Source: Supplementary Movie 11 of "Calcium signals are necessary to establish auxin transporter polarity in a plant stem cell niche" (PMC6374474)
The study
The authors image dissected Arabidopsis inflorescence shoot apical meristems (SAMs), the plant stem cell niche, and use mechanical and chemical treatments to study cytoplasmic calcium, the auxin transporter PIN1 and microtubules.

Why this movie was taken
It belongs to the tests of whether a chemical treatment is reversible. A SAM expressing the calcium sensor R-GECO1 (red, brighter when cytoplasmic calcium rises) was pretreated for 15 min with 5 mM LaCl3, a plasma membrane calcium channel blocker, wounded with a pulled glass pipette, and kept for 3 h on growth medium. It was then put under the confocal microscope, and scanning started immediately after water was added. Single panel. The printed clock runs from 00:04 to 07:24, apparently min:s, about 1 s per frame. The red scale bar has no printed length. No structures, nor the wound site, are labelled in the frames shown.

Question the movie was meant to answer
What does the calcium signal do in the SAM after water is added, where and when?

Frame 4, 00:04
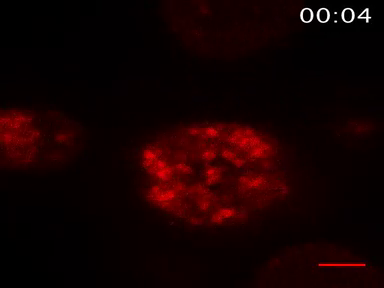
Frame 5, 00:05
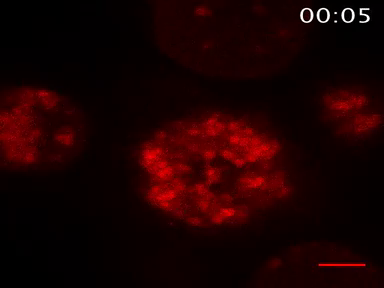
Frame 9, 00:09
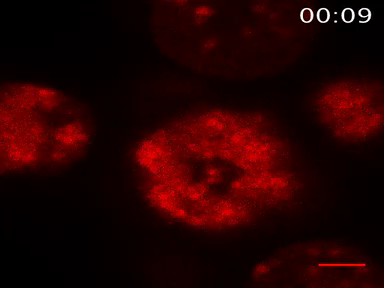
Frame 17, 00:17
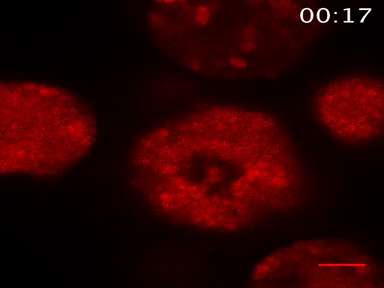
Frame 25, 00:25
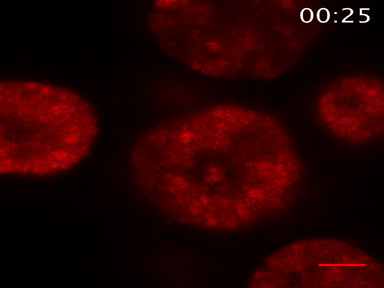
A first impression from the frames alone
Water is followed by a train of weakening calcium rises at lengthening intervals. The dome rises broadly near 00:11 and 01:59, then weakly near 04:33 to 05:00, and later shows only local signals. A single osmotic step would most simply give one transient. Repetition suggests that the channel and pump system is excitable, with a recovery time, and is driven by a fading input such as settling turgor. The background asks whether the tissue can signal again, and does not predict a damped series with slowing intervals. The cause is inferred, and there is only one sample.

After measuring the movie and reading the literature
Two calcium rises after water, already published
After water is added, calcium in the shoot tip rises twice, about 11 s and 118 s on the clock; the paper already reports this two-step response, and the supposed third rise is only weak, patchy, unsynchronised activity.

No control for the water itself exists in these files, so what follows describes timing, not cause. When water reaches the lanthanum-recovered meristem, calcium in the dome is high twice. The first rise is already under way in the first lit frame and peaks near 11 s; the second climbs slowly and peaks near 118 s. The first stands a fifth or more above the later trough in 83 of 93 blocks, the second above its flanks in 89 of 93, with half of the second peaks inside ten seconds. Neighbouring flower primordia have their main peaks between 56 and 72 s in the same frames, so a whole-field change of laser or display does not explain the pattern. Focus shift may have shaped the first rise, because the outline of the dome was still growing.

The rest of the first reader's description does not hold. The second rise is not weaker than the first in three regions. The third is a 7% bump in the dome mean. It is above noise, and 51 of 93 blocks are active at some time between 205 and 335 s, but never more than 23 together at the moments tested, against 89 for the second rise. The activity is strongest at the left and right edges. With two dome-wide rises there is one interval, and lengthening cannot be measured.

Movie 12, the BAPTA recovery, repeats the pair (22 and 105 s; 65 of 66 blocks in the second), with no dome-wide third rise and only weak bumps in neighbours. Its first peak is partly clipped. Mechanical stimulation in Movies 7 and 10 gives one main transient, in short recordings. Spontaneous oscillations are about 22 min apart.

The paper reports the pair. It calls the response biphasic, gives primary and secondary peak timings from 11 experiments, plots the mean, shows this meristem at 00:04, 00:14, 01:00, 01:58 and 05:00, and suspects the washing. A reviewer asked for an unwounded wash control, which was not done. Swelling, dilution of leftover lanthanum and contact with water remain unseparated.

Repeated calcium rises after one dilution step are known in Chlamydomonas, within seconds, and lanthanum-sensitive hypo-osmotic calcium transients in rice cells. I found no damped, slowing train in a meristem, and this movie does not show one.

Two small things are left: organs differ in timing here, though not in the same order in Movie 12, and late patches persist. Depth, focus and ordinary spiking could explain both. The finding is mainly a rediscovery plus a trend that measurement does not support.

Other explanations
(a) Damped excitable train with lengthening intervals and fading drive: about 0.05. For: small dome-mean bump at 249 s; 51/93 blocks active at some time in 205-335 s; weak bumps in two Movie 12 neighbours. Against: rise 2 not smaller; at most 23/93 blocks together; 0 of 1 in Movie 12 dome; the published mean has two humps and nears baseline by 300 s. Only one interval is measurable. That plot stops at 300 s and averaging could hide unsynchronised third rises.
(b) Focus or movement makes the rises: about 0.05 for rise 2 (2.46-fold median block change while neighbours fall smoothly); about 0.5 that it shapes the start and height of rise 1 (outline still growing, black first frames). No calcium-insensitive marker, so not fully excluded.
(c) Late patches are the published spontaneous spikes or the start of ordinary oscillations: about 0.6. For: both are described (Fig. 3a,b). Against: clusters at the edge rather than lone cells; no single-cell test.
(d) Delayed wound response: about 0.05. Mechanical movies give one transient; prodding response lasts 73 +/- 18 s. No unwounded control.

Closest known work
Nearest: PMC6374474 (source, opened): same movie, same two rises, quantified, n = 11. Left as new: only the late patches and the different timing of neighbouring organs, both one movie.
PMC5111745 (opened): Chlamydomonas, repeated spatially uniform calcium rises after dilution with deionised water (3.93 +/- 0.47 in 60 s, about 1.9 s each): several rises after one osmotic step, but single algal cells and seconds.
PMC3313898 (passages opened): cultured rice cells, hypo-osmotic calcium transient inhibited by LaCl3, GdCl3 and BAPTA; no train in the passages read.
PMC9871814 (passages opened): roots on a chip, salt and PEG; nothing on a two-phase water response in those passages.
PMC12712432 (abstract only): how meristems sense hydraulic change is only beginning to be understood.

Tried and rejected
Duplicate frames: none. Saturation: none in the dome in any frame. Third rise as a dome-wide event: rejected by the block test, which finds rise 2 in 89/93 blocks. Rise 2 weaker than rise 1: rejected in three regions, with the focus caveat. Third rise in the Movie 12 dome: none. Literature searches for a damped, slowing train in a plant meristem after water: none found. Could not be run: water-only, iso-osmotic or unwounded controls, volume or ratiometric check, calcium-insensitive marker, Source Data.

